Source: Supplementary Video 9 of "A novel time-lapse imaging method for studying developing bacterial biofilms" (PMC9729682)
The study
The authors build an Arduino-controlled setup inside an incubator. A robotic arm lifts the Petri dish lid for each photograph, so that whole biofilms on agar can be filmed from above without lid condensation. They try it on five Bacillus subtilis strains.

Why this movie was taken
It places two strains isolated from topsoil side by side, strain 102 (left) and strain 106 (right), filmed independently under the same conditions. Each plate of biofilm-promoting MSgg agar received a 5 µl drop of overnight culture and was kept at 30 °C and about 85% humidity. Imaging is bright-field stereomicroscopy with reflected light from an LED ring, at 0.8×; there is no fluorescent marker. The dish bottom is painted black. Photographs were taken every 6 min for seven days. The green clock gives days, hours and minutes after inoculation. Scale bars 1 cm. Focus was occasionally corrected by hand. The file ends on a credits card.

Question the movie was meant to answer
How do the growth and gross morphology of the two strains' biofilms compare over time?

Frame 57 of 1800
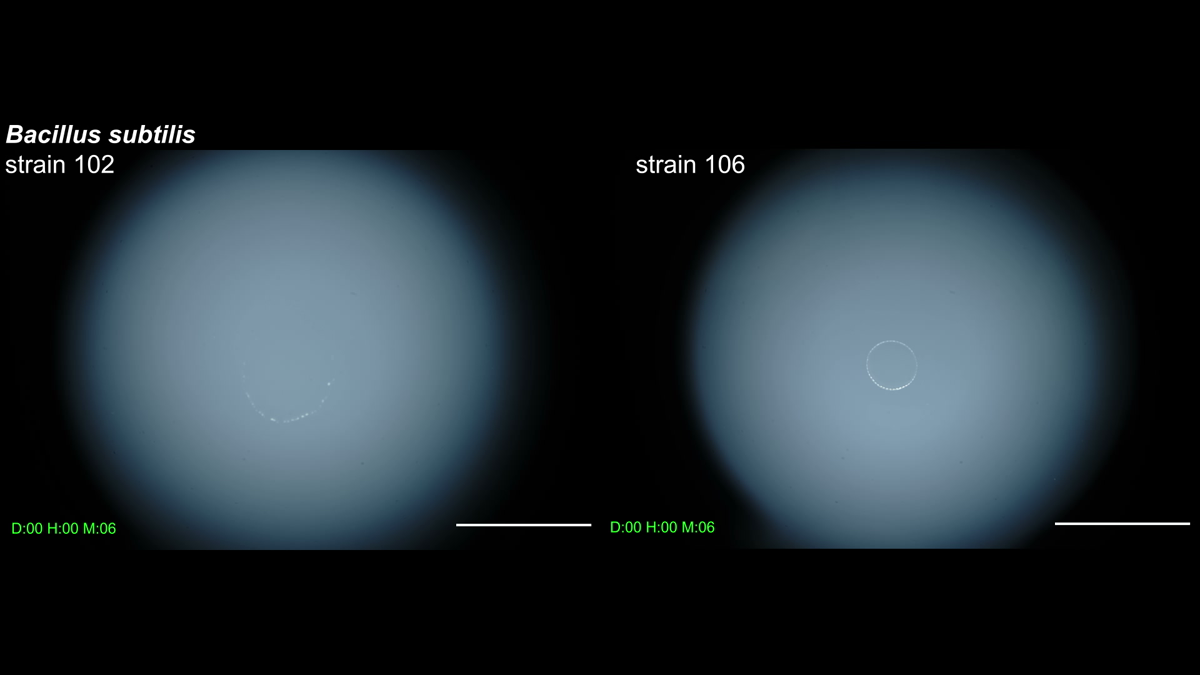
Each plate carries a founding population of Bacillus subtilis: millions of genetically identical rods, probably, delivered in 5 µl of overnight culture onto MSgg agar. In well-studied strains, such cells divide, then split the labour. Some stay motile, some secrete the matrix (the EPS polysaccharide, TasA fibres and the water-repellent BslA coat), and some later sporulate. Matrix binds the cells into a sheet that spreads as growth, osmotic swelling and surfactin-aided wetting push the edge outward, and that wrinkles when growth is confined. The movie asks how far two topsoil isolates, 102 and 106, differ in spreading and architecture when food, temperature and humidity are the same.

Six minutes after inoculation neither strain has built a biofilm. The cells are still suspended in, or settling from, the liquid drop, whose curved edge returns the LED ring as a string of bright beads; that outline marks liquid, not growth. The interior looks almost like bare agar, so the cell layer is too thin to scatter much light. Strain 102's drop already covers more ground, roughly 6–7 mm across against about 4 mm for 106, with a fainter, incomplete rim. Carried-over surfactin could have flattened it, but a wetter agar surface or different pipetting would do the same, so the founding areas are unequal before growth begins.

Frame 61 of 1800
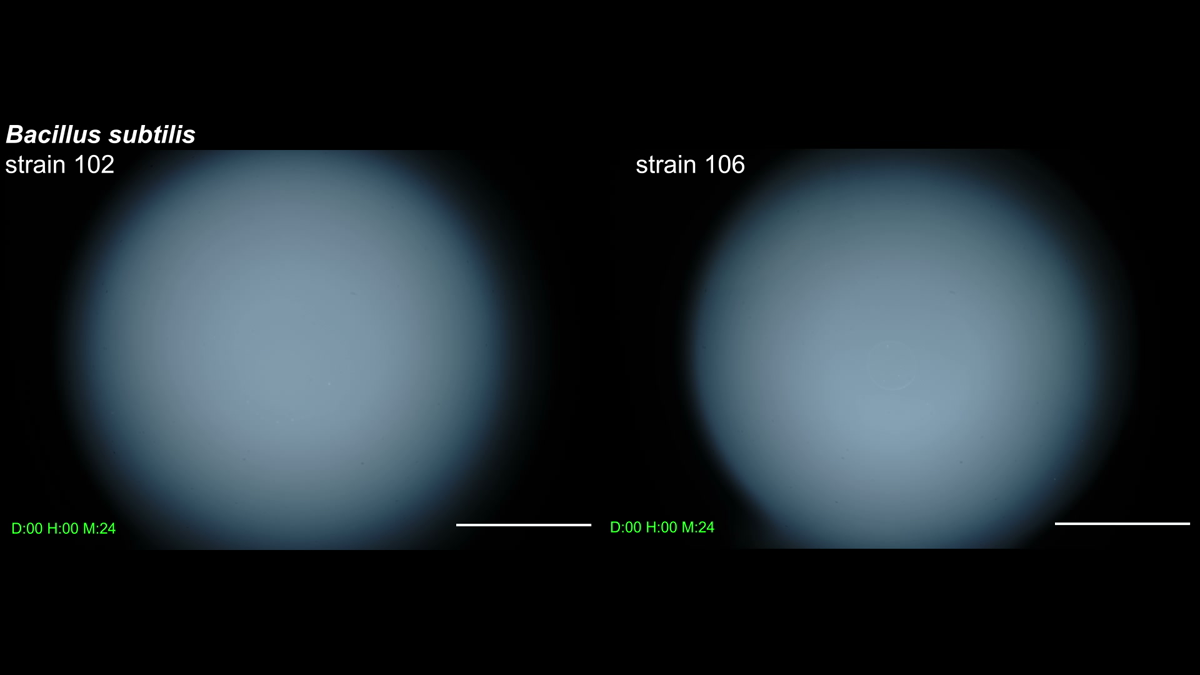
Both founding populations are passing from life in a liquid drop to life on a surface. Within 18 minutes the bright rims fade away as the agar soaks up the drops and some water evaporates, probably leaving the rods stranded in a thin wet film. Strain 106 keeps only a very faint ring, the same size as the original drop, with a few specks inside. The liquid edge therefore stayed pinned while the drop flattened, and did not creep outward. The ring could be cells carried to the edge as the drop dried, or just a last trace of the meniscus. Strain 102's outline is essentially gone.

Neither strain shows growth: 18 minutes is probably too short for even one doubling in cells leaving an overnight culture, which must first restart ribosome and enzyme synthesis on MSgg's glycerol and glutamate. The cells remain too sparse to scatter visible light, so near-invisibility here does not mean they have died or left.

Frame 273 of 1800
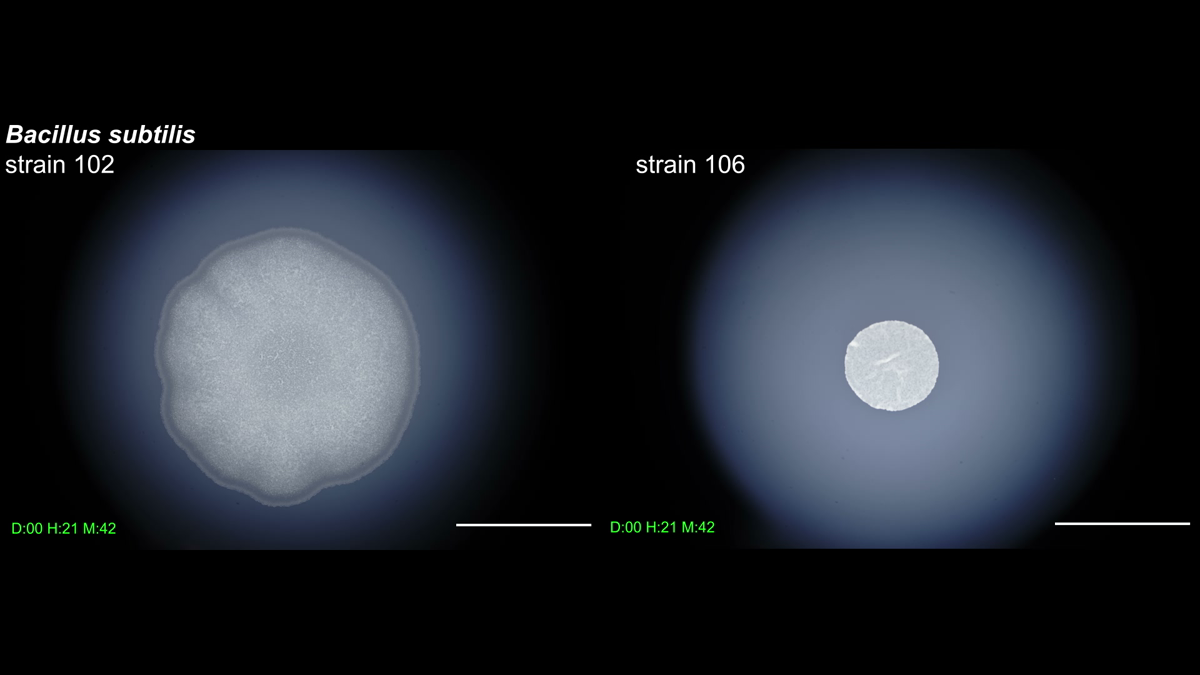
Both strains first grow on the footprint of their drop, but 102 then bursts outward while 106 thickens in place. In 106 the ring at the old drop edge brightens from about 1.5 h, supporting the idea that drying left cells there, as in the 'coffee ring' of other B. subtilis spots (PMC9486643). Its cells fill the disc, which stays near 4 mm until about 11 h and then widens to 7 mm. The dense, opaque sheet has already buckled into a few central folds, probably because matrix-bound cells grow faster than the edge can yield.

Strain 102's drop area becomes faintly visible by 3.5–4.5 h and brightens abruptly at 5–6 h, just as thin branches shoot from its edge. By 7 h they span about 12.5–13 mm; then the tips stall, glint as if capped with liquid, and the gaps between them fill. In other strains on synthetic medium, surfactin spreads first, dendrites follow, and layering up comes last (PMC5296600); this view cannot tell swarming from sliding. Afterwards a rounder edge moves on more slowly, reaching about 20 mm, behind which radial streaks give way to a granular layer. Refocusing near 19 h sharpens that grain, so its suddenness is not biological.

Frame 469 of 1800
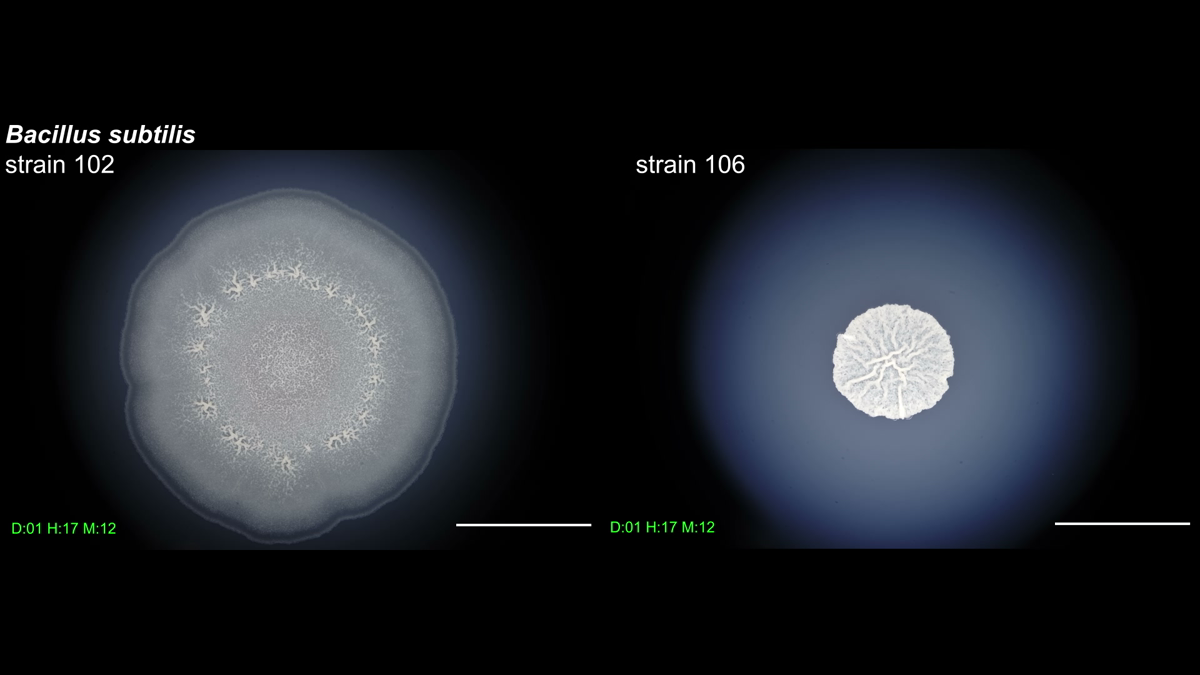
Both strains are now building relief, but 102 keeps spreading while 106 nearly stops. In 102, vertical folds or thickenings appear by 25 h at discrete sites on a ring about 13 mm wide, near the branched colony's width at 7.6 h. Old fingers or gaps may have left thickness differences that seed buckling. The ring stays in place as branches grow outward from it, while the edge advances steadily from about 20 to 25 mm. Expansion therefore seems confined to the outer zone, and the slower front has not stalled as nutrient depletion might predict. A fine mesh develops over the founding area; its faint tint could be pulcherrimin, an iron pigment, or a lighting change.

Strain 106 widens from 7 to 9 mm, progressively slower, as its first folds rise and branch radially to the rim. Continued growth behind a slowing edge would create this compression. In other B. subtilis biofilms, local cell death focuses folding and wrinkles carry liquid; neither can be seen here.

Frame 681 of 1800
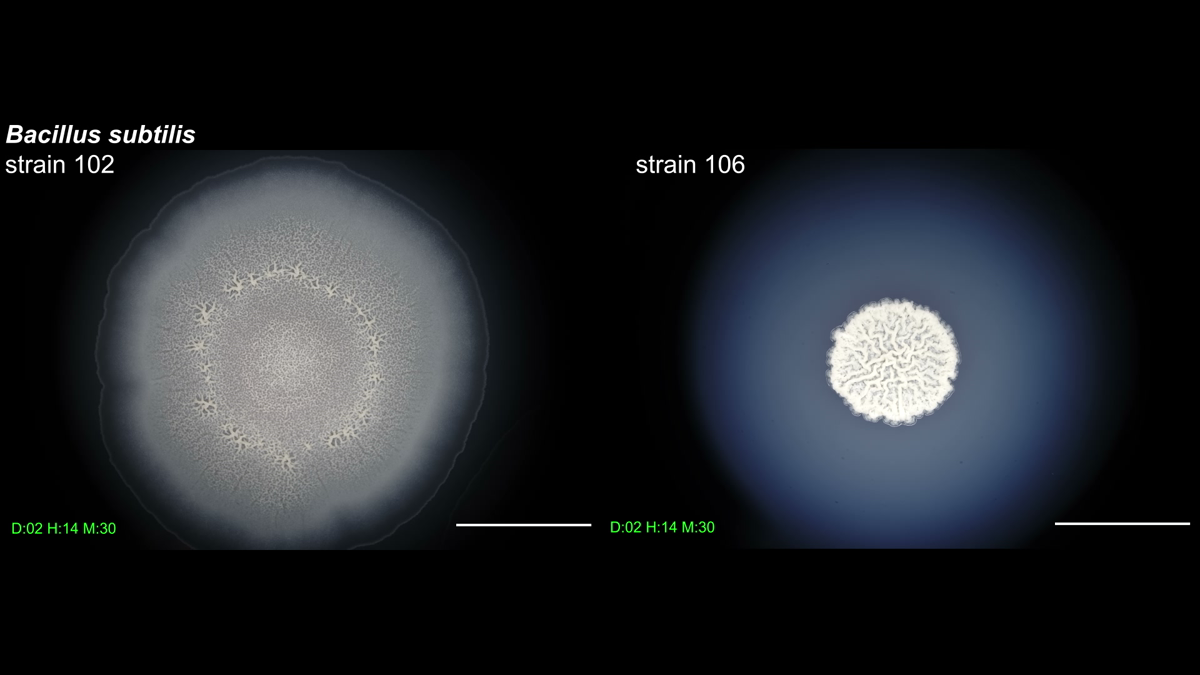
Both strains are now remodelling existing biofilm more than claiming new agar. In 102, an inside-out maturation front fills the gap between the founding area and the fixed ring, then carries the fine mesh out to about 10 mm from the centre. The faint tint grows with this mesh and is weaker in the outer zone, while bare agar beside strain 106 does not gain it, which argues against a simple lighting change; pulcherrimin remains possible, but so do matrix or spore build-up. The ring's relief peaks near 57 h, and its finest branches then begin to fade. The edge still advances, from 25 to 29 mm, slowing slightly, but a nearly transparent margin separates it from the dense layer. Spreading is probably outpacing thickening there, although weaker light at the edge exaggerates this.

Strain 106 gains under 1 mm in width. Its radial folds give way to a crowded labyrinth of broad ridges, as expected if confined growth keeps compressing the sheet. Thicker sheets generally buckle into wider folds, which could explain its coarse relief beside 102's mesh. From about 48 h, small lobes emerge around its rim, perhaps local outgrowths toward fresher agar.

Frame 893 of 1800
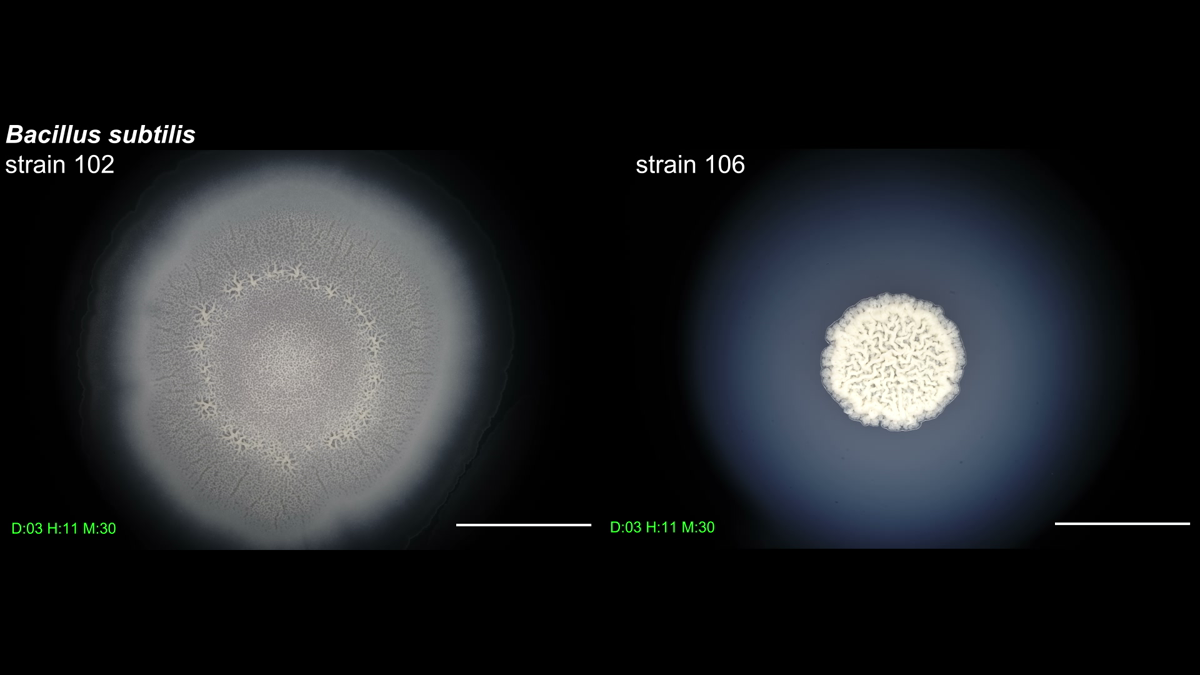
Both strains keep expanding slowly while their older biofilm continues to remodel. In 106, the marginal lobes broaden and merge into a scalloped, translucent collar, and the whole biofilm widens from about 9.7 to 10.5 mm. Growth at the edge is therefore slow but ongoing, probably fed by fresher agar outside. Inside, ridges swell and the grooves shrink to short pits, consistent with continued cell and matrix accumulation. The sheet turns creamier while the surrounding agar does so far less, so pigment or sporulation is possible, but neither is identified here.

In 102, building and flattening now overlap. The fine mesh creeps to about 11 mm from the centre and radial creases sharpen in this youngest belt, where they would relieve compression around the circumference. Inside the ring and just outside it, the mesh has passed its peak and begins to lose relief, so the wave of maturation is followed by a wave of softening. The faint front advances from 29 to about 32 mm. Behind it, the thin margin 13 mm from the centre brightens on one flank although bare agar dims slightly, so cells or matrix are probably filling in there.

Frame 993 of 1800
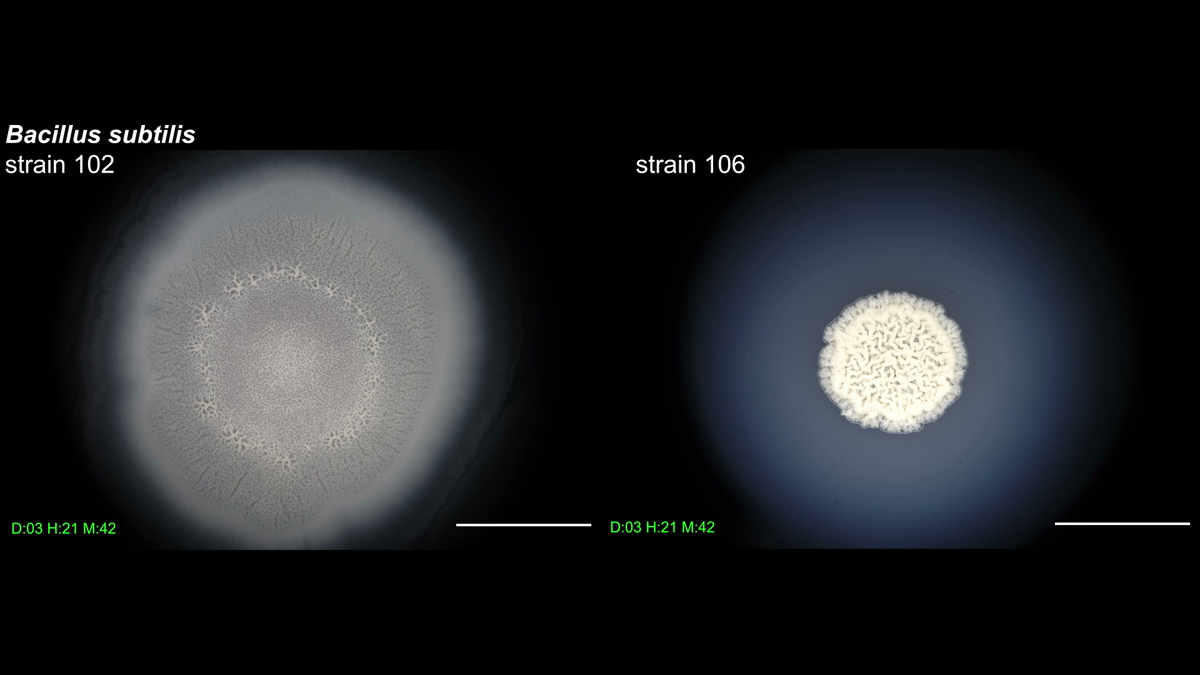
Strain 106 is now growing mainly at its rim, while its older interior has become almost static. The biofilm widens by roughly 0.3 mm in 10 h, about the same slow pace as before, so the edge has not run out of usable nutrients. The collar broadens and becomes finely pleated along the radius, whereas the central ridges and pits keep their positions and nearly their shapes. Probably the young margin is still soft and better fed, and growth around its circumference folds it, while the thick centre is stiffened by matrix or contains many slow or sporulating cells. A stable outline cannot tell us which, nor whether central cells are still metabolising.

Strain 102 keeps its layout but is losing relief. The ring, creases and mesh stay in place, yet their fine contrast falls by about a tenth in 10 h, from the centre to beyond the ring, with no loss of overall brightness outside the ring. Ridges dull and grooves lighten, so the sheet is probably flattening or its grooves are filling. Its outer front still creeps about 0.6 mm on one flank, while the opposite flank has practically stalled about 16 mm from the centre.

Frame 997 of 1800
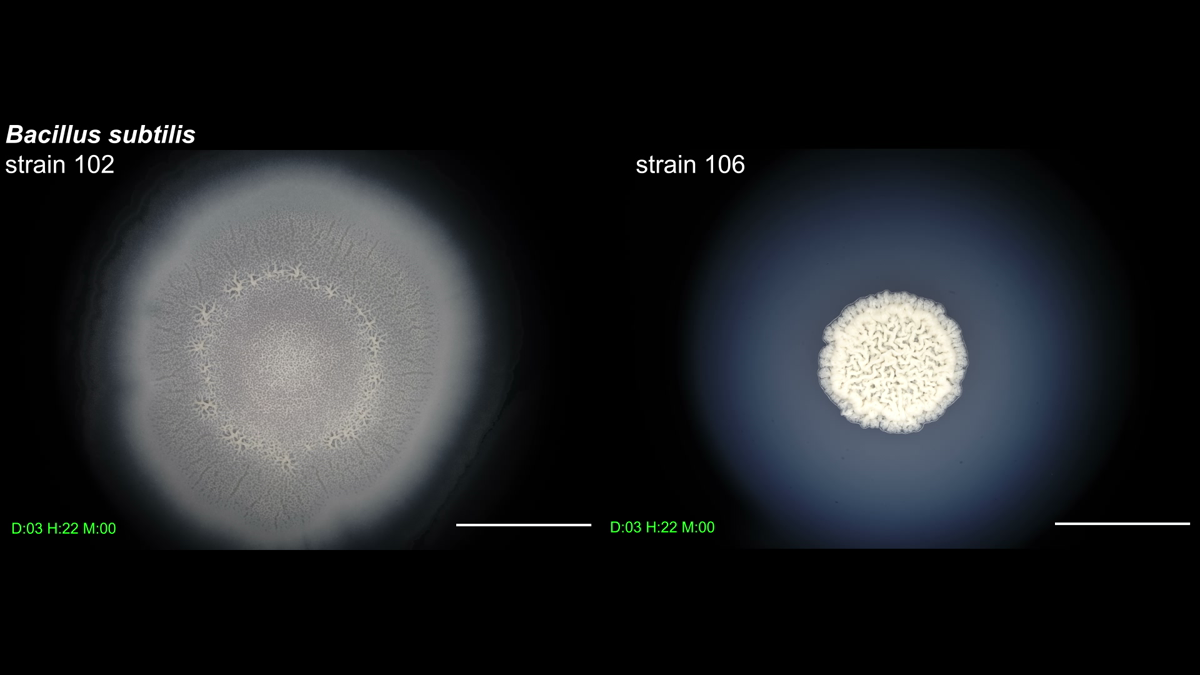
Neither biofilm changes visibly in these 18 minutes, as expected for communities that now grow and remodel over hours. At strain 106's recent pace, its width should increase by only about 0.01 mm in this time, and strain 102's outer front should advance by no more than about 0.03 mm. Both are too small to resolve here, so stillness does not mean that growth has stopped.

Strain 106 keeps the same ridges, pits and marginal pleats, and strain 102 keeps its ring, creases and mesh. This rules out any sudden collapse, rupture or burst of spreading that could be seen at this scale. Matrix probably holds both sheets in shape while individual cells continue to metabolise, divide, sporulate or die, but none of those activities can be read from the unchanged relief.

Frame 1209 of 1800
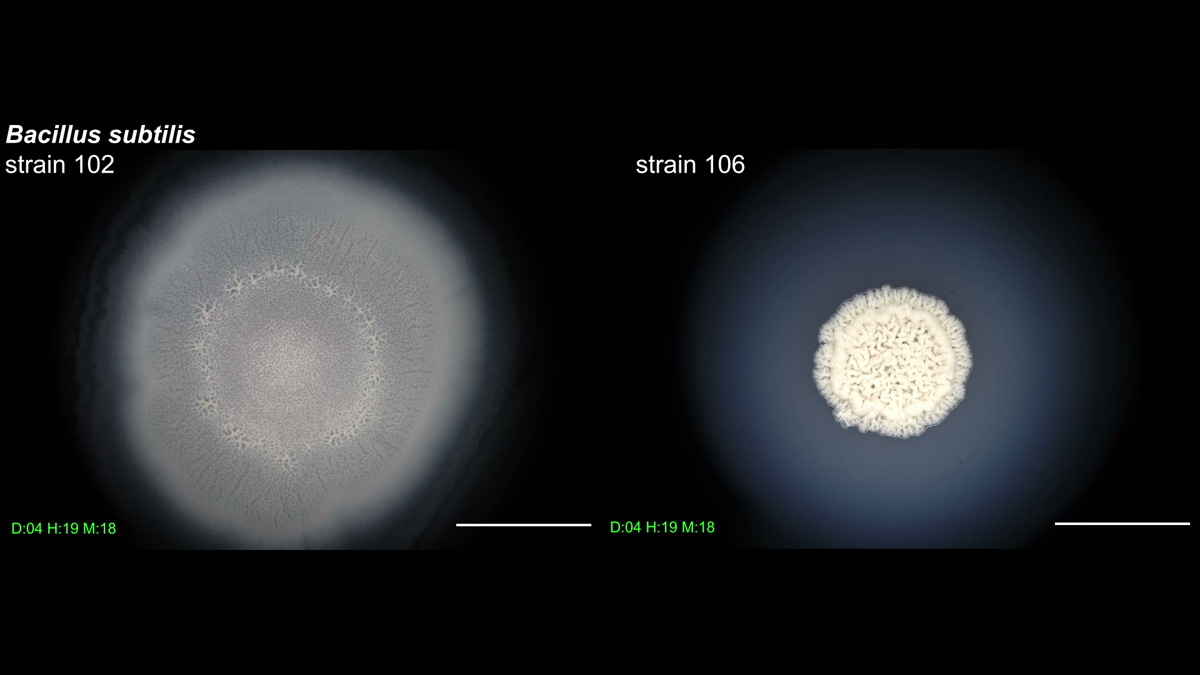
Strain 106 keeps growing at its margin, and one short stretch of that margin now starts to behave differently. Over 21 h the biofilm widens steadily from about 10.8 to 11.5 mm, so the edge still reaches usable nutrients. From about 106 h two small translucent bulges emerge side by side; by the end this patch is over 1 mm wide and projects about 0.4 mm beyond its neighbours. It could be a local variant, or simply a wetter or weaker spot. Elsewhere the collar's pleats become deeper radial folds, as expected if new cells and matrix crowd the circumference, while the outer ridges merge into a smoother, thick band. Most inner pits stay in place, like a set scaffold, although relief cannot show cell state.

Strain 102 goes on losing relief, but ever more slowly. The mesh and creases outside the ring fade most, by about a fifth; the ring and centre fade less. The decline is gradual, and refocusing near 114 h accounts for only about a twentieth, so defocus is not the main cause. Grooves may be filling with cells, matrix or liquid, or the sheet may be relaxing as material breaks down. On one flank the front reaches nearly 18 mm from the centre by about 105 h, where the light runs out.

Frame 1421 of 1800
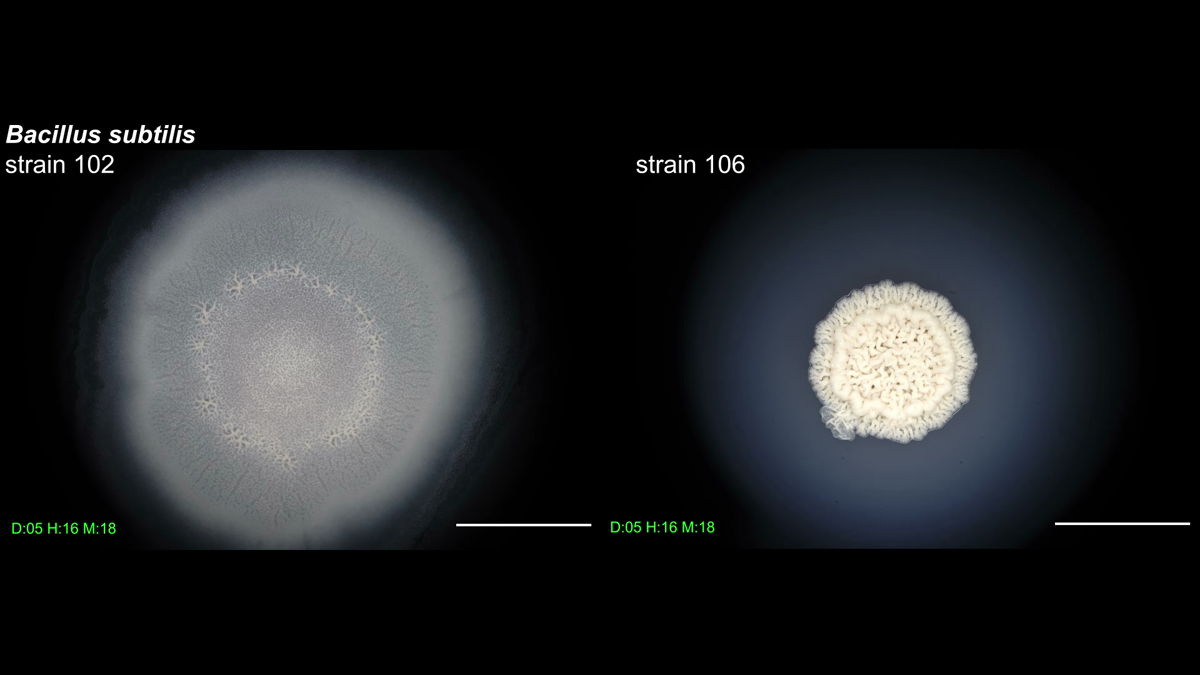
Strain 106 still grows mainly at its rim, and its odd sector now clearly leads. The small translucent patch already present at the start of this interval grows steadily over 21 h into a thin, crumpled lobe about 3.3 mm across that projects roughly 1 mm past its neighbours. A clone carrying a mutation that affects sporulation, cell density or matrix could produce this, with its descendants kept together by growth at the edge; in other B. subtilis colonies, edge outgrowths have been traced to mutations in motility and biofilm regulators (PMC13228054). Local wetness, lysis or partial detachment could look similar; the folds suggest that the lobe retains some cohesive matrix.

Elsewhere the collar keeps its radial pleats as the main body widens to about 12.2 mm. The thick band inside it becomes more continuous and some pits narrow, so the interior may still be accumulating material, although its layout is largely set.

Strain 102's softening has nearly run its course: ring, mesh and creases lose only a few per cent more relief. Change shifts to its thin margin, where bright grains begin to stand out at the outer boundary of the dense layer; what they are cannot be told here.

